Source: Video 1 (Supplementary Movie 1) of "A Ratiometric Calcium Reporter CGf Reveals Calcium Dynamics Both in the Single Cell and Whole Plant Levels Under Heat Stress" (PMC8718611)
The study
The authors built CGf, mCherry fused to the calcium reporter GCaMP6f, and used it to image cytosolic calcium in Arabidopsis leaves and pollen tubes under heat.

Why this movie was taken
It is the whole-rosette experiment. A soil-grown plant, about 3 weeks old, Col-0 expressing CGf from the UBQ10 promoter, was kept in dim light, then imaged under a fluorescence zoom microscope. Single panel. Green: GCaMP6f, brighter when calcium rises. Magenta: mCherry, calcium-independent reference. The clock (H:M:S) runs from -02:00:00 to 02:59:50. Blue excitation light starts at -2 h and stays on; a heat pad is on from 0 to 1 h (about 24 to 40 °C in about 6 min), then recovery. Images were taken every 5 s; many movie frames are repeats. The scale bar is unlabelled (1 mm in the matching figure; not confirmed for the movie).

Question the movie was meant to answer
Does cytosolic calcium in the rosette leaves change with blue light and with heat, and if so when, where and for how long?

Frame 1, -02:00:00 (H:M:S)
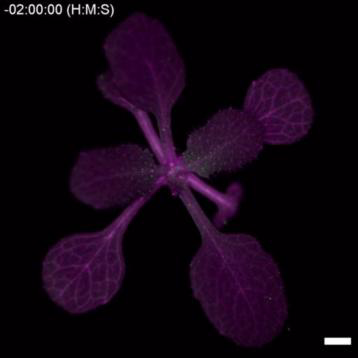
The plant is a young Arabidopsis rosette whose leaf cells are at or near resting calcium, just as blue excitation begins after dim light. Older rounded leaves on long petioles surround younger blades that attach close to the shoot apex, and veins connect them all. Plant cells normally hold cytosolic calcium at around 100 nM, with pumps and exchangers moving it into the vacuole, ER and cell wall space, so opening channels can raise it quickly. In other work, phototropins drive such a rise under blue light, and heat can also trigger calcium entry. The experiment asks when and where each stimulus does so here, and for how long; the light that reads the sensor is itself a stimulus.

At this moment mCherry dominates every leaf and GCaMP6f is barely visible, as expected for low calcium. The reference marks petioles and the vein networks of the rounder leaves most strongly, probably because vascular cells are small and rich in cytoplasm, whereas mesophyll cells are mostly vacuole. Faint, speckled GCaMP6f signal sits at the bases of the two young blades. These still-maturing cells may have slightly higher calcium, but denser cytoplasm or stronger reporter expression could also explain it; one frame cannot decide.

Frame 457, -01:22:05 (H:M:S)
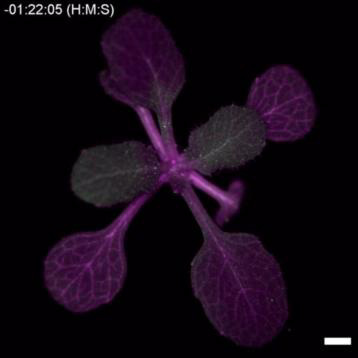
Leaf cells are raising cytosolic calcium well before any heat, each leaf class on its own schedule. The oldest rounded leaves gained a weak GCaMP6f signal within about 3 minutes of blue light, peaked near 10 to 12 minutes and fell back by about 20; the two larger leaves show a still weaker, simultaneous bump. A very young leaf at the apex climbed next, peaked around -01:40 to -01:37 and has since faded. The two young blades followed. Calcium rose first at their proximal margins near -01:39, ran along the margins to the tip by about -01:29, then patches filled the interior within about 2 minutes. Both blades are now almost evenly raised, while the left blade's base has dropped back to mCherry dominance.

That fall at the base favours real calcium elevation over high expression for the diffuse signal noted at the start. The slow spread along the margin suggests neighbouring cells recruiting one another, though staggered local responses would look similar. The first wave fits the timing known elsewhere, where blue light raised calcium within about 3 minutes through phot1 (PMC4915525). The half-hour lag of the young blades could instead reflect accumulating light stress or reactive oxygen. Without a dark control, spontaneous activity remains possible.

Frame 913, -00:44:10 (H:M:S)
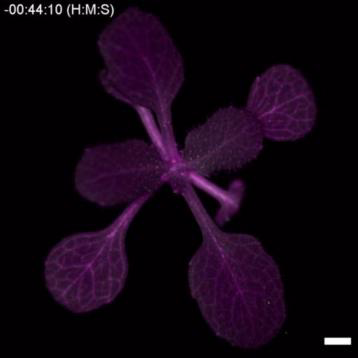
The leaf cells have cleared most of their raised calcium although blue light is still on, so the response is a transient that shuts itself off. In the left young blade, GCaMP6f fades from base to tip: the tip stays raised until about -01:09 and is near rest by -01:03. Along the margins, recovery follows the order of the rise, each stretch staying raised for about 13 to 18 minutes. The interior filled almost together yet also clears base first, so its distal cells hold calcium up longer, perhaps because removal is weaker or entry lasts longer there. The right blade also declines, but its proximal half keeps a weak signal. The two larger leaves respond more weakly: calcium is raised in the upper leaf's petiole and lamina base and along the lower leaf's proximal margin, peaking around -01:17 to -01:10, then subsiding.

Entry channels or photoreceptors probably desensitise while pumps and exchangers remove calcium. Bleaching alone would not readily explain loss from base to tip under continuous light. The rosette is therefore near a low baseline before heating, though the right blade is not fully quiet.

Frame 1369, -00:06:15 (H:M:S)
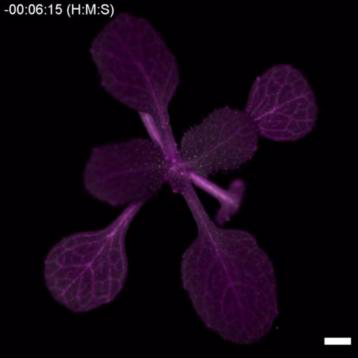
The rosette's leaf cells hold cytosolic calcium near rest for this whole interval, despite continuous blue light. No leaf starts a new wave of GCaMP6f signal, and mCherry dominates almost everywhere, so the earlier transients do not repeat within these 38 minutes. Probably the light-triggered pathway has adapted and pumps now balance any remaining entry. The right young blade still keeps a weak GCaMP6f haze toward its base. The bright speckles on both young blade bases persist although the diffuse signal rose and fell around them, so they are more likely trichomes, perhaps partly autofluorescent, than calcium events.

The growing leaves slowly move without any visible calcium change: the upper leaf swings across an older leaf beneath it, the lower large leaf shifts sideways, and the left blade appears shorter, possibly from tilting. The oldest rounded leaves barely move, which suggests uneven growth in younger petioles. This quiet state is the baseline for heating.

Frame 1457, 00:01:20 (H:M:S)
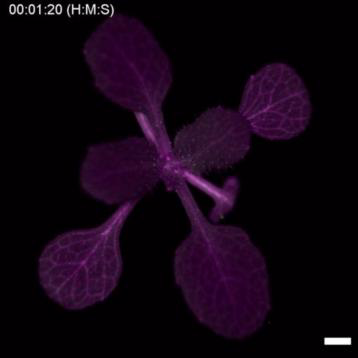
The leaf cells have not visibly raised cytosolic calcium in the first 80 seconds of heating. mCherry still dominates every blade and petiole, no front or patch of GCaMP6f appears, and the right young blade keeps only the weak haze it had before heat, strongest at its base but reaching most of the blade. The last minutes before heating were equally quiet, so any rise that follows can be judged against a stable baseline.

The warming is probably still mild: if the pad heats steadily, it is only near 28 °C now, and the leaves, raised above soil on petioles, should lag behind it. The silence therefore argues against an immediate, rosette-wide calcium burst at the first warming, but does not test the response to 40 °C. Either the cells have not reached a triggering temperature, or entry is still matched by removal.

The whole rosette moves together and dims slightly after heating starts, more likely a shift of the heated support and focus than leaf movement or a calcium change.

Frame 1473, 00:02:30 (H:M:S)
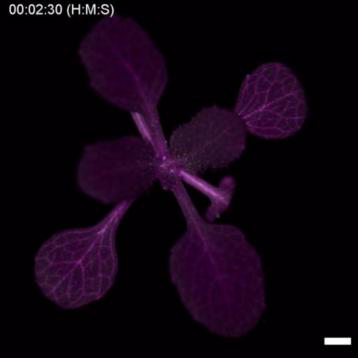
The leaf cells still show no sustained rise in cytosolic calcium two and a half minutes into heating. GCaMP6f starts no front or patch in any blade, and slight differences in the right young blade and the lower large leaf's petiole are too small and short-lived to count as a response. The right blade's weak haze has not grown with warming.

With steady heating the pad would now be near 31 °C, and the leaves probably cooler. In Arabidopsis and moss, plasma-membrane cyclic-nucleotide-gated channels can admit calcium during heat shock, probably sensing membrane fluidity (PMC8381196), so these cells may not yet have let in enough calcium to outpace the pumps. Warmth also dims fluorescent proteins, which could mask a very small rise. The rosette again drifts as one unit, consistent with the support moving rather than the leaves.

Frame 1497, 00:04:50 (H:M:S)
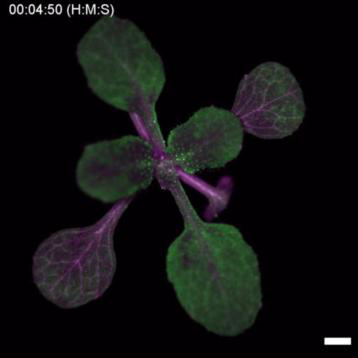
The leaf cells now raise cytosolic calcium across most of the rosette, the first clear response to heat. After no change until about 3:05, GCaMP6f appears faintly by 3:40 in the four younger leaves, mainly toward their margins and tips, then climbs steeply after 4:15 and fills most of each blade. Midribs, central lamina and petioles lag, and the lower large leaf keeps a low patch near its base. The oldest rounded leaves respond later and more weakly.

Near-simultaneous onset in separate leaves suggests that each senses warming locally, unlike the staggered light responses. Thin margins may heat faster than thicker midribs, though differing channel abundance or cell-to-cell spread is also possible. With steady heating the pad would have been near 34 °C at onset. Heat-gated entry, perhaps amplified by internal stores, probably outpaces the pumps.

The speckles on the young blade bases brighten too, so my reading of them as non-calcium signal was too strong; they may be trichomes that also respond.

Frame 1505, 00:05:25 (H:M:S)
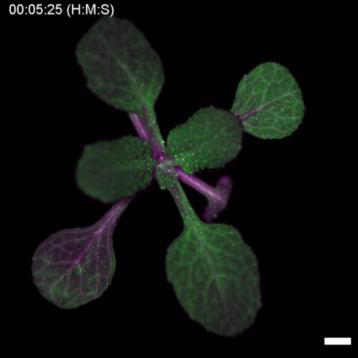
The leaf cells are running a brief calcium transient that reaches margins and tips first and then midrib and petiole, and the first regions to respond have just passed their peak. The upper leaf's lamina has lost about a fifth of its GCaMP6f signal relative to mCherry while its base and petiole gain it. The lower large leaf begins to fade distally as its midrib, petiole and the low patch near its base fill in. Both young blades fill strongly at their centres while parts of their outer margins start to dim, and the youngest tissue at the apex rises too.

The pad should still be warming, so this turn downward does not need cooling: entry channels probably inactivate while pumps clear calcium. Thermal dimming alone cannot explain loss and gain in one leaf. Margins also led under blue light, when the plant was not being heated, so margin cells may simply respond more readily. What differs is the start: proximal margins under light, but the whole edge and distal blade almost together under heat. Delayed warming of thicker tissue or cell-to-cell spread could add to the lag of midribs.

The upper-right rounded leaf now matches the strongest blades, so older leaves are late but not all weak; the lower-left one is only starting, and the small blade on the exposed petiole, perhaps a cotyledon, stays near rest.

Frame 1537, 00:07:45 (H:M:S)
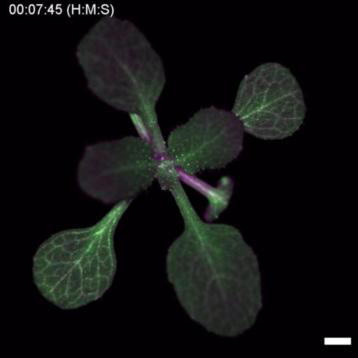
The late-responding organs now run the same heat transient, while the leaves that fired first are falling toward rest. In the lower-left rounded leaf, GCaMP6f fills the distal lamina by 6:00 while the midrib still lags. The midrib and petiole follow by about 7:10, as the tissue between veins is already dimming. The upper-right rounded leaf went through this sequence earlier but has lost only about a third of its peak. Both young blades are about halfway down at their tips and keep stronger signal near their bases and midribs, as do the two larger leaves.

The small blade on the exposed petiole rises from about 6:35, so it was late rather than unresponsive. Its petiole and the one beneath the upper leaf begin filling from the blade end, while their inner ends lag.

The pad should be near 40 °C now, so calcium is falling without cooling. The cells probably respond to warming itself, then inactivate entry while pumps restore calcium. Repeated blade-to-petiole order fits either cell-to-cell spread or slower warming of thick tissue; veins look prominent partly because they hold more reporter.

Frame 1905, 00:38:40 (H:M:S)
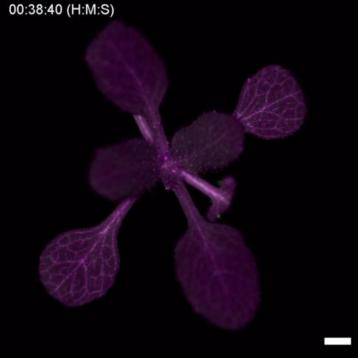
The leaf cells end the heat transient and return almost to resting calcium while the heat pad is still on. The rise reaches the inner end of the small blade's petiole by about 10:00 and peaks there near 12:30 as that blade itself fades, completing the blade-to-petiole sequence. The fall is not quite smooth: calcium in the upper leaf's lamina rises slightly again near 13:00 and the lower large leaf pauses, a small second hump that the young blades lack. Most laminae and petioles are again mCherry-dominated by about 18 to 23 minutes. The young blade bases and the youngest leaf at the apex clear last, the apex between 23 and 30 minutes. The right young blade alone keeps a weak haze, much as before heating.

Holding the heat therefore does not hold calcium up: channels probably inactivate or adapt and pumps catch up, so the cells respond to the temperature change more than to its level. The slow clearance in young tissue could reflect later warming, prolonged entry or weaker removal.

Several blades also look slightly shorter, possibly tilting upward as Arabidopsis leaves do in warmth, though focus and support drift could contribute.

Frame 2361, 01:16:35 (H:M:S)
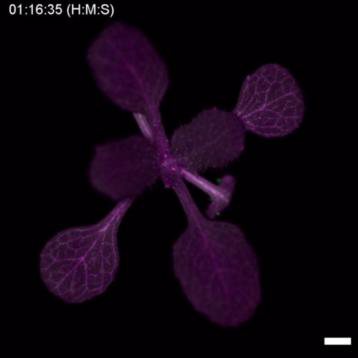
The leaf cells stay near resting calcium through the last 21 minutes of heating and show no clear response after the pad switches off at 1:00. mCherry dominates every blade and petiole at about 4, 10 and 16 minutes into recovery, and no front of GCaMP6f crosses a leaf. The right young blade keeps its weak haze, if anything slightly fainter by the end. A few GCaMP6f-channel points at the margins of the small blade on the exposed petiole persist across the switch, so they are not a cooling response.

Warming therefore triggered entry but the return probably does not, as expected if the channels open on heating and pumps already balance leak. In other work, fast chilling of Arabidopsis does raise calcium, but this cooling is probably slower and ends near 24 °C. A local rise lasting only a few minutes could have been missed, and 16 minutes is too short to exclude a delayed recovery response.

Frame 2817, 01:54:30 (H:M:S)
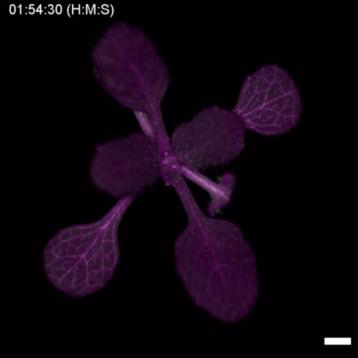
The leaf cells keep cytosolic calcium near rest to almost 55 minutes after the heat ended. mCherry dominates every blade and petiole, and no GCaMP6f front or patch arises. A rise as broad and slow to clear as the heat transient should have shown, though a brief local one could still have been missed. The right young blade's haze stays steady, and the points on the small blade's margin persist.

Cooling back has therefore left no visible lasting calcium signal so far, probably because entry is closed or adapted and pumps balance the remaining leak. Blue light, now on for almost four hours, has not restarted its early response either. Whether the heat pathway has regained its sensitivity is untested without a second pulse.

Several outer blades look slightly shorter or narrower, notably the lower large leaf and the lower-left rounded leaf. Continued slow tilting, perhaps circadian, or mild water loss could explain this, without any accompanying calcium change.

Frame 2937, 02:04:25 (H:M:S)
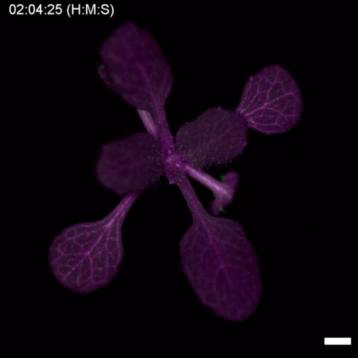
The leaf cells hold cytosolic calcium near rest in most of the rosette through about 64 minutes of recovery. mCherry dominates every blade and petiole, no GCaMP6f front develops, and the right young blade keeps its steady haze. The left young blade looks faintly and unevenly raised from about 1:55 to 2:03 while the larger and rounded leaves dim slightly. This could be a weak local calcium rise, but it is near the limit of what the movie can show. Entry and removal otherwise remain balanced.

The upper leaf keeps moving without a calcium change: its outer margin draws inward relative to the rest of the rosette and uncovers the edge of an organ beneath it. That edge carries faint GCaMP6f-channel points like those on the small blade, and the partly hidden petiole there runs roughly opposite the small blade's petiole. The two are therefore probably the paired cotyledons. Such lasting points on the oldest organs suggest ageing or damaged tissue, or autofluorescence, rather than calcium signalling. The movement could be tilting or continued petiole growth.

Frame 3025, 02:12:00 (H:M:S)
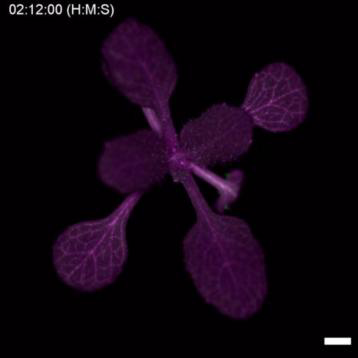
The youngest leaf at the apex begins a new rise in cytosolic calcium, while the rest of the rosette shows no transient at 72 minutes of recovery. Its blade was dark for most of recovery; GCaMP6f becomes visible in it around 2:08 and keeps gaining through 2:12 with mCherry steady. One young organ acting alone, more than an hour after heating, recalls its separate transient under blue light. It could be a delayed recovery response, renewed light sensitivity or spontaneous signalling in growing tissue; the movie cannot say which.

At about 2:09 the right young blade's weak haze drops, but this is not calcium clearing. The GCaMP6f channel falls in every organ within one 35-second update by a similar amount, while mCherry does not change. Cells in old and young leaves would hardly pump calcium down in unison, so the imaging or its processing most likely shifted. The apparent level of that haze is therefore partly technical.

The edge beneath the upper leaf is largely hidden again, which favours tilting over petiole growth for its movement. The GCaMP6f-channel points on the exposed probable cotyledon persist.

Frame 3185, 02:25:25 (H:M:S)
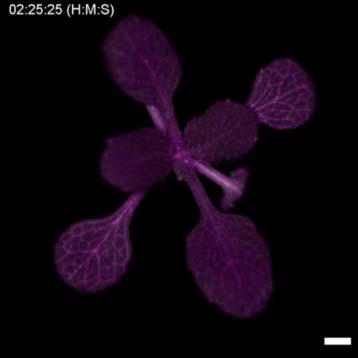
The youngest leaf at the apex reaches the peak of its own calcium transient at about 2:20, while all other leaves stay near rest. GCaMP6f is strongest toward its free edge and tip, and mCherry in the leaf does not change, so more reporter or a closer focus does not explain the rise. It is smaller than this leaf's responses to blue light and to warming, and it is already easing by 2:25. Entry here briefly outpaces removal in one growing organ, and nothing spreads to the neighbouring young blades or petioles. What starts it is unknown: temperature and light have been steady for a long time, so an internal rhythm of growth or development is possible.

Elsewhere mCherry dominates every blade and petiole and no GCaMP6f front appears. The right young blade's weak haze grows only slightly, in step with the rest of the rosette, which gives no evidence of renewed calcium entry there. The rosette drifts slowly and spreads slightly in view.

The GCaMP6f-channel points on the exposed probable cotyledon vary between moments without a trend, so they give no evidence of local signalling.

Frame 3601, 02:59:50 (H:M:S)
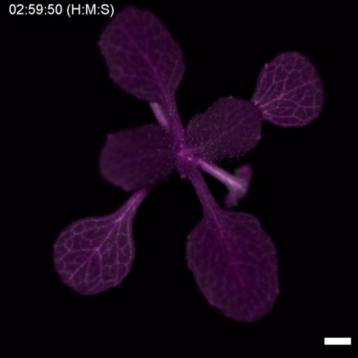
The youngest leaf at the apex ends its separate calcium transient, returning to rest by about 2:43, roughly 35 minutes after it began. No other leaf follows, so the transient stays within one organ. The other leaf cells finish the three-hour record near resting calcium: mCherry dominates every blade and petiole, and no GCaMP6f front or patch appears. The right young blade keeps a weak haze.

The leaves slowly spread outward without any visible calcium change. The upper and lower large leaves become longer and broader, while the exposed probable cotyledon's petiole hardly lengthens, so this is not just magnification. Blades lowering and flattening probably explain most of it, with some expansion growth, and this favours reversible tilting over lasting water loss for the earlier shortening.

Overall, blue light was followed by staggered transients that ended within the first hour, and warming gave a broader one that began after three to four minutes and mostly cleared during heating. Both suggest entry that adapts under a continuing stimulus, though the light link lacks a dark control. The late apical transient shows that young tissue can also fire without any change in heat or light.

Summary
Leaf cells keep cytosolic calcium low by balancing entry against pumping. When a stimulus opens entry, calcium rises briefly and then falls, even if the stimulus continues. Under blue light, the oldest rounded leaves rose weakly from about 3 minutes and peaked at 10–12. The youngest leaf peaked around -1:40 to -1:37. In the young blades, calcium ran along the margins from base to tip over about 10 minutes, then filled the interior near -1:28. Larger leaves peaked weakly around -1:17 to -1:10, and by -0:44 most tissue was near rest, where it stayed until heating.

Warming produced nothing clear until about 3:05 (minutes:seconds). Calcium then rose faintly by 3:40 and steeply after 4:15, first at margins and tips of the younger leaves. It reached midribs and petioles as outer regions began to fall. Rounded leaves and probable cotyledons responded later. Most tissue was near rest by 18–23 minutes, and the apex by about 30, with heat still on. I saw no rosette-wide transient during cooling or recovery, but the youngest leaf alone rose from about 2:08:00, peaked near 2:20:00 and cleared by 2:43:00 (H:M:S). Heat-gated entry followed by channel inactivation is a likely mechanism, but the movie does not show channels.

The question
The movie answers clearly for heat and partly for light. Cytosolic calcium rises in all leaf types during warming: 00:01:20 shows rest, 00:04:50 the broad rise, 00:07:45 late organs active while early ones fall, and 00:38:40 near-complete recovery during heating. From 01:16:35 to 02:59:50 there is no second general response, only the single-leaf transient around 02:20; small or brief ones could be missed.

Calcium also rises after blue light begins, leaf by leaf (-01:22:05), and mostly subsides by -00:44:10. Without a dark control, light cannot be separated from spontaneous activity, and the late apical transient shows that a leaf can fire with no change in heat or light. There is one plant, leaf temperature is unmeasured, and the overlay gives no calcium concentrations. Several abrupt plant-wide shifts of the GCaMP6f channel, including one at 02:09, leave mCherry unchanged and are probably technical, so the right blade's weak haze remains ambiguous.

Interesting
1. Margins lead in the young blades under both stimuli, so thin edges warming faster is not the whole story. Under light the signal creeps along the margin from base to tip in about 10 minutes; under heat the edge fires almost at once. I am confident of the order, less of the cause. Compare phototropin mutants and dark controls, and map leaf temperature during heating.

2. The small probable cotyledon rises at about 6:35, and the front crosses its petiole toward the shoot between about 7:10 and 10:00. If the bar is 1 mm, this is near 10 micrometres per second. That matches local wound and touch waves and is well below vascular ones (PMC9586480). It could be cell-to-cell spread or slow warming. Heat one blade locally, cool its petiole, and test glutamate-receptor-like channel mutants.

3. The youngest leaf runs a calcium transient by itself more than an hour after heating, smaller than its light and heat responses. The rise is clear; its cause is not. Record unheated plants for the same hours to see whether such events are spontaneous.

4. Both probable cotyledon petioles have a higher GCaMP6f share after heating than before (about 0.57 against 0.47 of the reference at 01:54). Much of their signal had already risen in the first 15 minutes of blue light and stayed. This could be lasting calcium elevation, mCherry bleaching or autofluorescence. My confidence is low. Measure ratios against unheated and reporter-free plants, with calcium calibration.

